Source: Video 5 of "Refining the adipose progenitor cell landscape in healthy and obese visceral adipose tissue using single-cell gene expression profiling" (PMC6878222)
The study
The authors use single-cell RNA sequencing to group adipose progenitor cells from mouse epididymal (visceral) fat into clusters, sort the clusters by flow cytometry using surface markers, and compare how the sorted cells grow and differentiate in culture.

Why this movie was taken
It is one of five movies, one per sorted cluster; this one is cluster 6 (sorted as CD55 low, CD9 high) from 3–4-month-old male FVB mice. Cells were grown to full confluence in a 96-well plate, then switched to adipocyte differentiation medium (insulin, rosiglitazone, 10% serum). Grey is the transmitted-light image; red is BODIPY 558/568 C12, a fluorescent dye added to the culture to stain lipid. Single panel, IncuCyte ZOOM imaging. The printed clock gives time after induction, from day 0, 0:00 to day 6, 9:26, in 44 frames (on average about 3.6 h apart). Field 1.70 x 1.27 mm; scale bar 300 µm.

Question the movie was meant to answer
After induction, do cells of this sorted cluster accumulate lipid, and if so when, where and in how much of the field?

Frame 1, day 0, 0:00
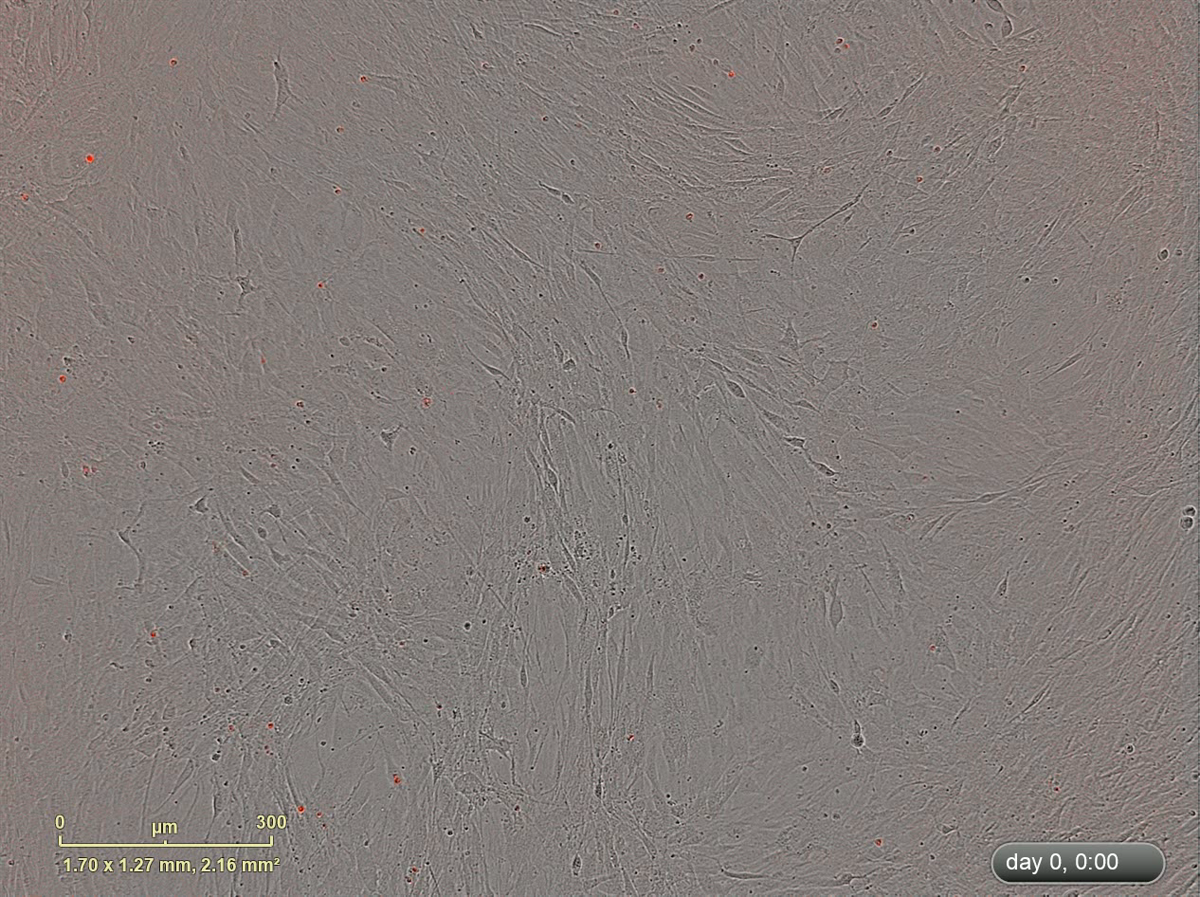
These are adipose progenitors from mouse visceral fat, fibroblast-like stromal cells that can become adipocytes. Insulin promotes glucose and fatty acid uptake and triglyceride synthesis, while rosiglitazone directly activates PPARγ, the transcription factor that switches on the adipocyte programme. Cells that respond normally round up from a spindle shape and, over days, store triglyceride in droplets. BODIPY C12 is a fatty acid analogue, so cells can take it up and its signal should concentrate where neutral lipid builds up. The test is whether this CD55-low, CD9-high population commits, and in what fraction of cells. In other work, CD9-high progenitors from visceral fat have been linked to a fibrogenic, matrix-producing fate, so a weak response is plausible.

At induction the cells are still undifferentiated: they form a confluent sheet of flat, elongated cells, aligned side by side in swirling bundles, as crowded fibroblasts do. A few darker, spindle or branched cells stand out against the sheet, and a few rounded ones could be dividing or dying. BODIPY marks only scattered single specks, with no clusters of droplets filling a cell; these are probably debris or dye aggregates, though occasional pre-existing lipid cannot be excluded. The diffuse haze toward the field edges follows no cells and is probably background, so lipid storage starts essentially from zero.

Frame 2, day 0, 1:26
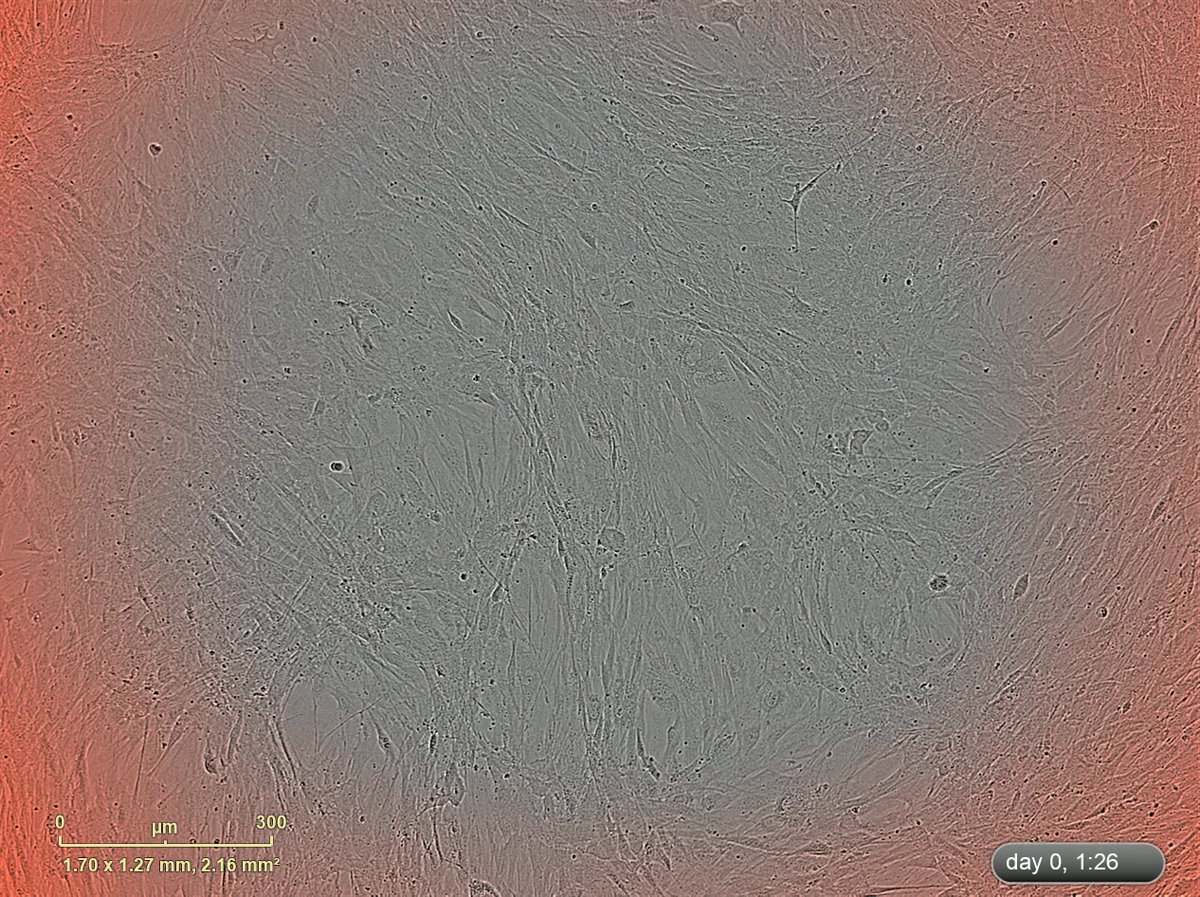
The progenitors have not begun storing lipid: 86 minutes after induction they still form the same flat sheet of elongated, aligned cells, and no cell shows a cluster of BODIPY-positive droplets. That is expected. Rosiglitazone and insulin can act on PPARγ and insulin signalling within minutes to hours, but building up the lipid-synthesis and droplet-coating proteins usually takes a day or more, so any early response here is probably transcriptional and invisible.

The strong rise in BODIPY signal around the field's margin crosses cells and thin gaps alike, so it is most likely free dye in the medium plus uneven illumination, not uptake by cells there. The bright specks seen at induction are no longer evident. Loose debris washed away would explain this, though the higher background could also mask them, so they remain weak evidence for pre-existing lipid. A few rounded cells persist, dividing or dying, with no sign of sheet-wide rounding.

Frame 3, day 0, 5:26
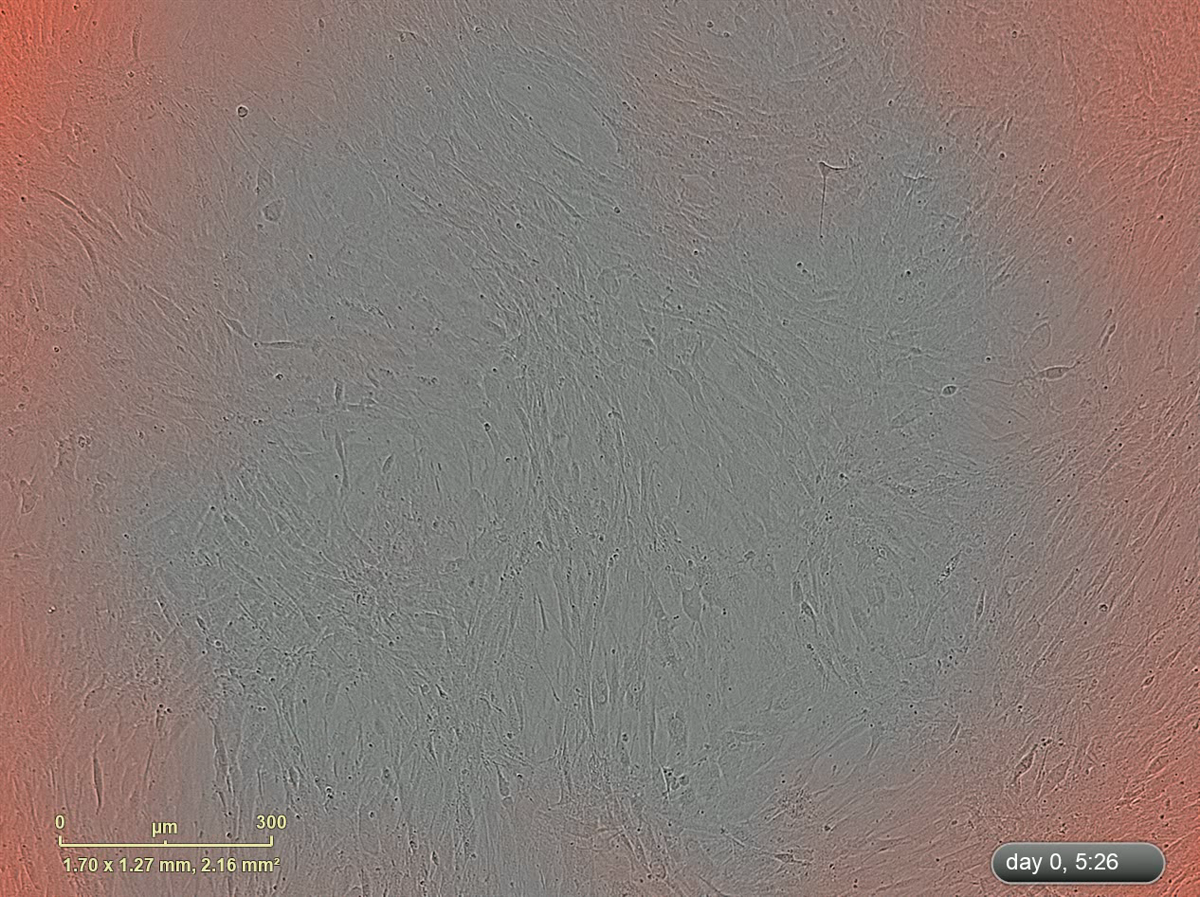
The progenitors are still in the lag before lipid storage. At nearly five and a half hours, they remain flat, elongated and aligned, and no cell shows a cluster of BODIPY-positive droplets. If PPARγ targets are being induced, their products have not yet led to visible triglyceride storage.

The sheet itself is not static. An open patch between bundles is no longer clear, and spindle cells now lie across it, so the cells are probably still migrating and spreading despite confluence; a small shift of the field makes this tentative. Two conspicuous rounded cells are also gone from where they stood, having either flattened after division or detached, which these two moments cannot separate.

BODIPY haze now reaches inward in faint patches, some over dense bundles. Diffuse dye entering cell membranes could contribute, but the signal has no cell outlines or droplets, so uneven background remains the likelier explanation.

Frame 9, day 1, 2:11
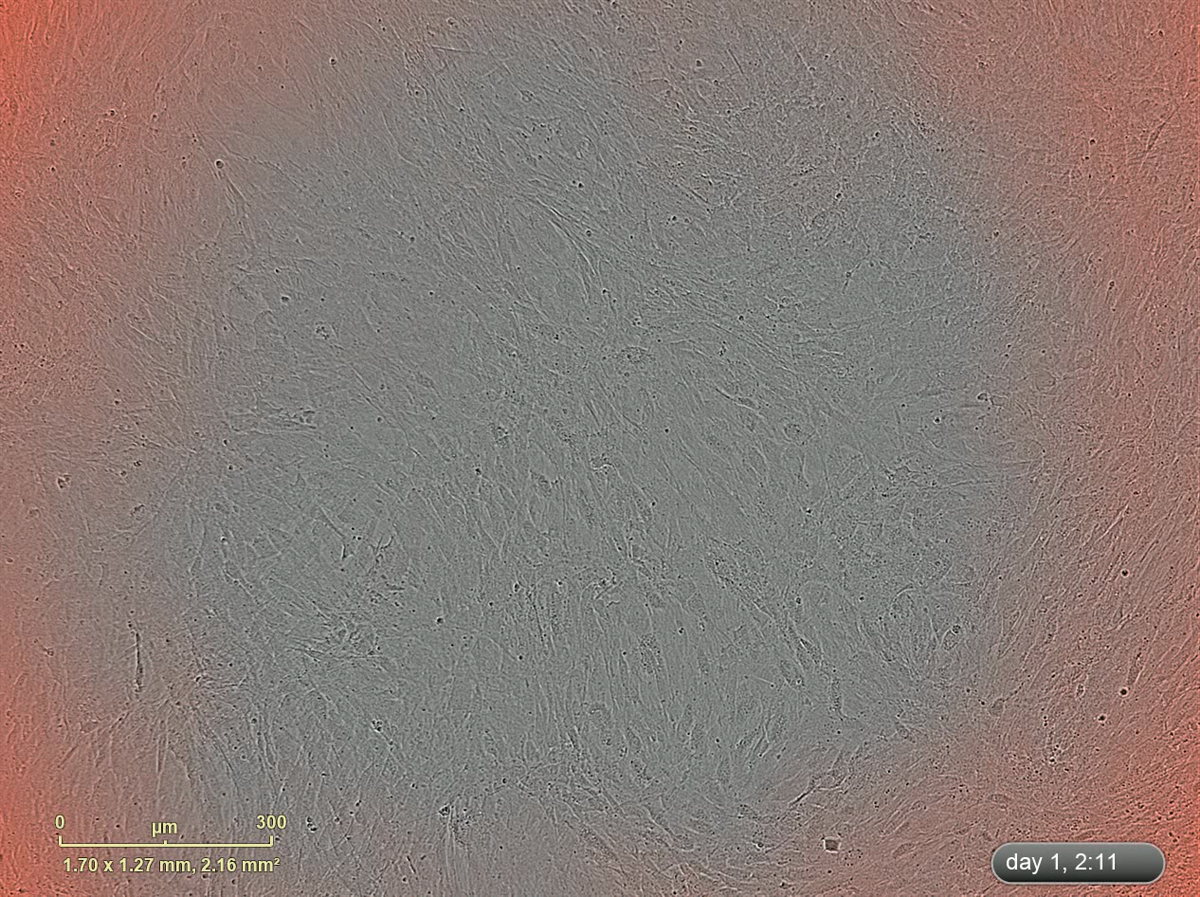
The progenitors have passed their first day in adipogenic medium without visible lipid storage: no cell contains a cluster of BODIPY-positive droplets, and most remain flat and elongated. This does not yet mark the cluster as resistant, because primary progenitors often need two or more days to build visible droplets after PPARγ is activated.

The sheet keeps remodelling. Dark spindle and branched cells, such as the one near the upper right, no longer stand where they did, while others appear elsewhere, consistent with cells crawling over or through the layer, though some may have flattened or detached. Toward the centre, several cells now look broader, with grainy cytoplasm around the nucleus. This could be vesicles, crowded organelles or the earliest tiny droplets; without matching BODIPY signal, it is not evidence of differentiation.

The faint inward patches of BODIPY haze have faded rather than resolving into cells, which strengthens the background reading and weakens the idea of membrane uptake there.

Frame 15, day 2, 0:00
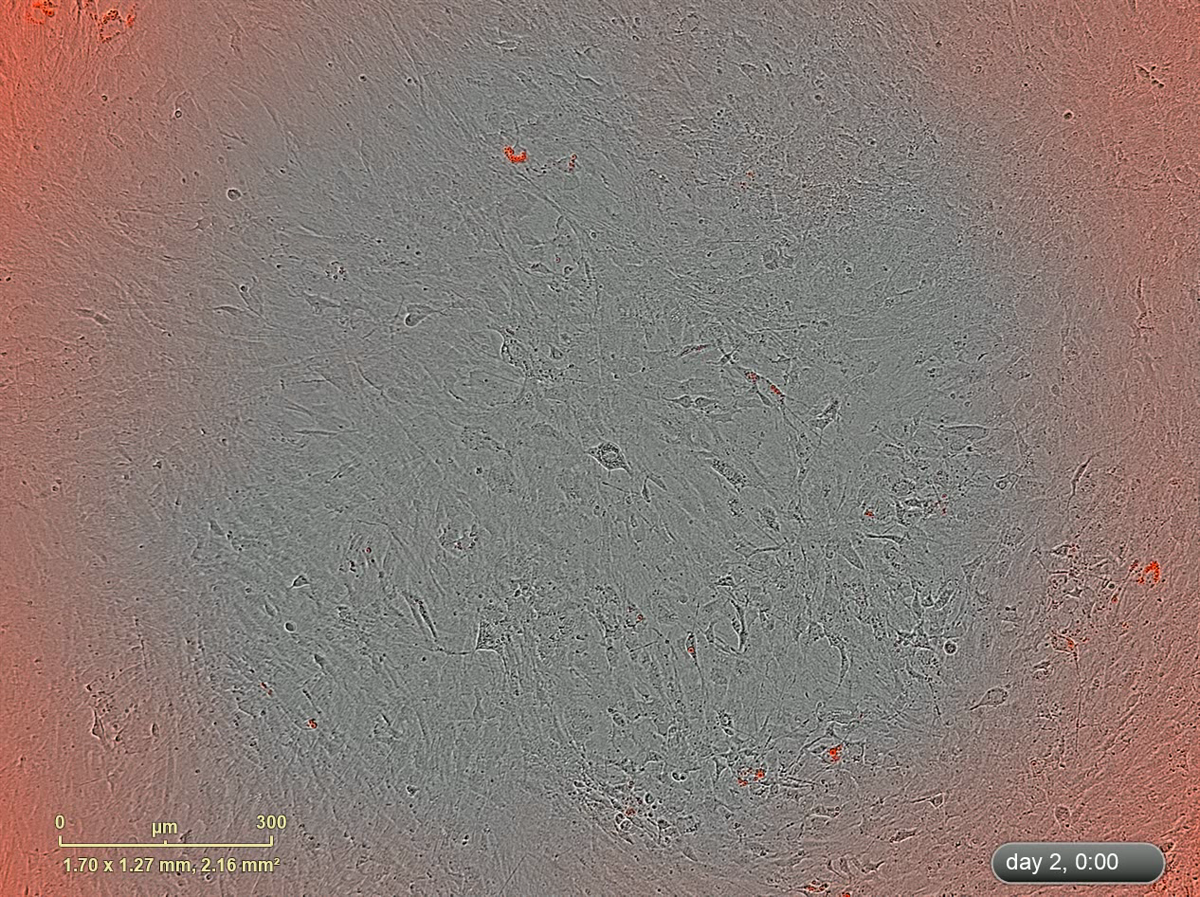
A small minority of progenitors has begun storing lipid, ending the lag. BODIPY first gathers into weak puncta in a few cells around day 1, 13:26, about 37 hours after induction, then brightens at the same sites over the next ten hours while new positive cells appear. Some puncta form a ring or crescent, probably small droplets packed around a nucleus. This cell-by-cell growth fits triglyceride synthesis downstream of PPARγ, and unlike the haze it is confined to cells; dye taken up by dying cells or phagocytes could explain a few.

Shape changes more widely than lipid. Especially toward the lower right, many flat cells have become compact, angular or branched, a change beginning before or alongside the first droplets. Loss of actin stress fibres, which favours adipogenesis in other work, is a likely cause, though stress could also cause retraction. Paired rounded cells appear briefly, consistent with some divisions despite confluence. Most cells remain BODIPY-negative, so the response is so far sparse and patchy.

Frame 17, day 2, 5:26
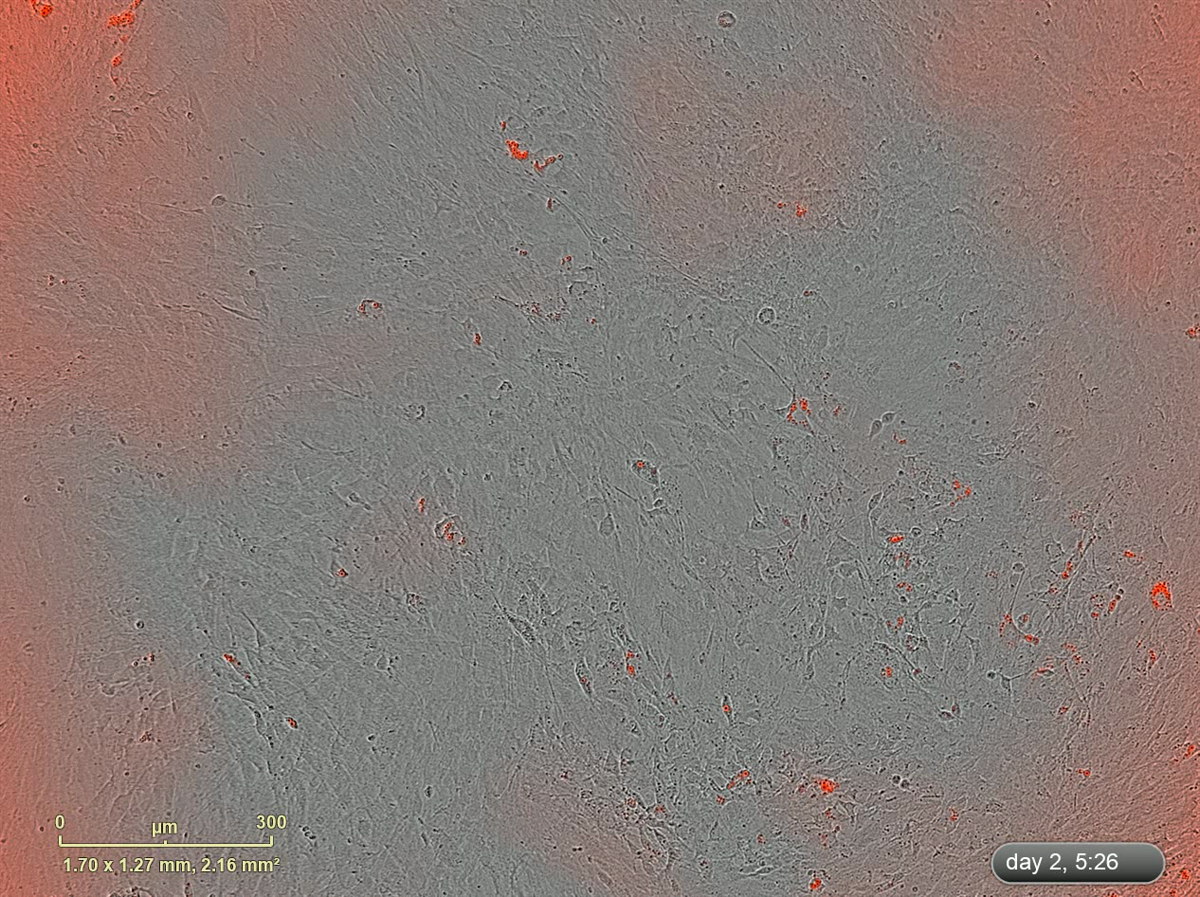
More progenitors are crossing into visible lipid storage, and the early responders are adding to theirs. BODIPY-positive cells become clearly more numerous over these five and a half hours, mostly among the compact and branched cells toward the lower right. The flat, aligned bundles at upper left remain largely negative. This overlap supports shape change preceding storage, although local density or signals between neighbours could also favour both.

A grainy, compact cell near the centre can be followed as it gains BODIPY puncta, and another to its left brightens, so some of that graininess probably was early droplets or the membranes producing them. The bright cell near the right margin keeps its ring of separate puncta, as expected when many small droplets fill the cytoplasm around a nucleus.

Rounded, paired cells come and go, consistent with a few continuing divisions. The returning haze patches mostly lack cell outlines, so they do not count as storage; most cells remain negative.

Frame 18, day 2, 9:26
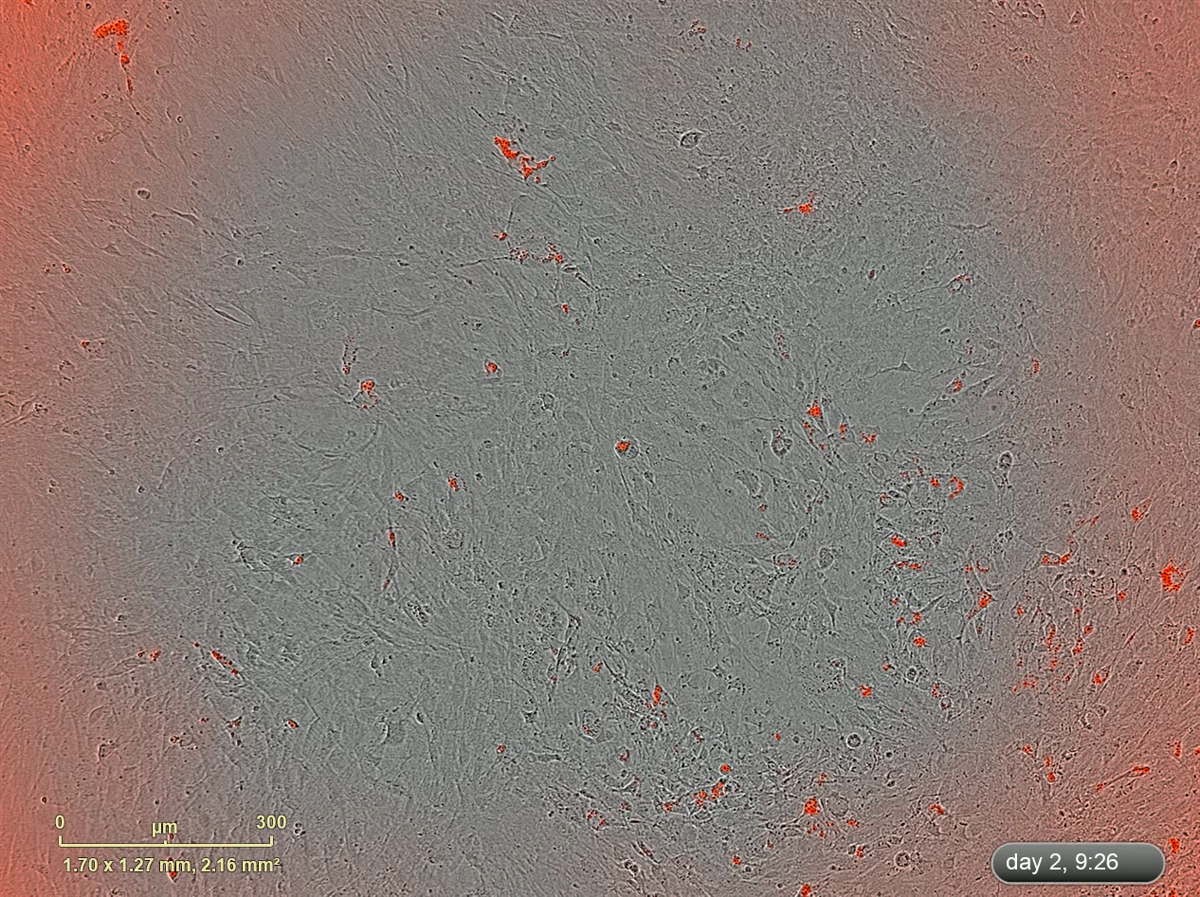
Lipid storage is advancing in two ways: committed cells are enlarging their stores, and further progenitors are starting. The ringed cell near the right margin now holds a broader, denser collar of BODIPY-positive puncta around a clear centre, probably its nucleus. That fits droplets being added or enlarged as fatty acids are esterified into triglyceride. The positive group above the centre also fills more of its cell bodies, and new positive cells appear mainly among the compact, branched cells at lower right.

Some responders remain spindle-shaped or branched, including a long cell near the lower right corner with BODIPY toward both ends. Full rounding is therefore not needed to begin storage, which loosens the earlier link between shape change and lipid.

The inward haze patches have faded while the puncta strengthened, further separating background from stored lipid. The aligned upper-left bundles stay mostly negative, so responders remain a minority, perhaps because the sorted cluster is mixed or because local cues differ.

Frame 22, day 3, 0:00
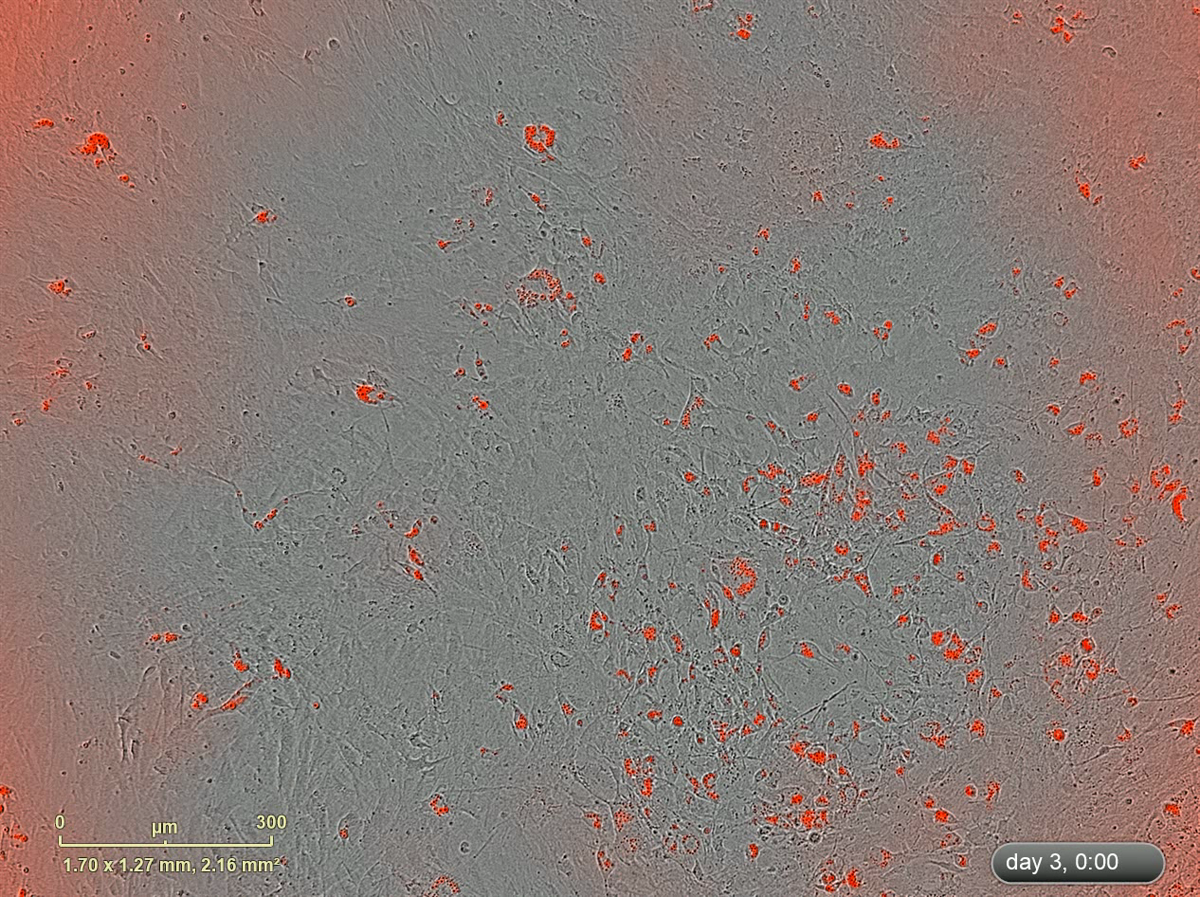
Adipogenic conversion is now spreading through the culture: over about 14.5 hours, BODIPY-positive patches rise steadily from about 80 to 270. This is far too large for division of the earlier responders alone, so most must be progenitors newly crossing into visible storage. A likely cause is cells reaching, at different times, the self-reinforcing PPARγ–C/EBPα state known from other adipocyte systems.

Recruitment is densest at lower right, where a quarter of the field now holds more than half of the BODIPY-marked area, and extends toward the centre. Isolated responders also appear at left and top, so it is not a clean advancing front. The aligned upper-left sheet stays largely negative in the same medium, which argues against dye simply accumulating in every cell.

Individual cells keep maturing and moving. Above the centre, the early responder and a lipid-bearing neighbour, still distinguishable at day 2, 13:26, press together so closely that their droplets look like one ring. The cell below them gains a broad ring of separate droplets. Stores remain multilocular, and many responders still have thin processes, consistent with early adipocytes.

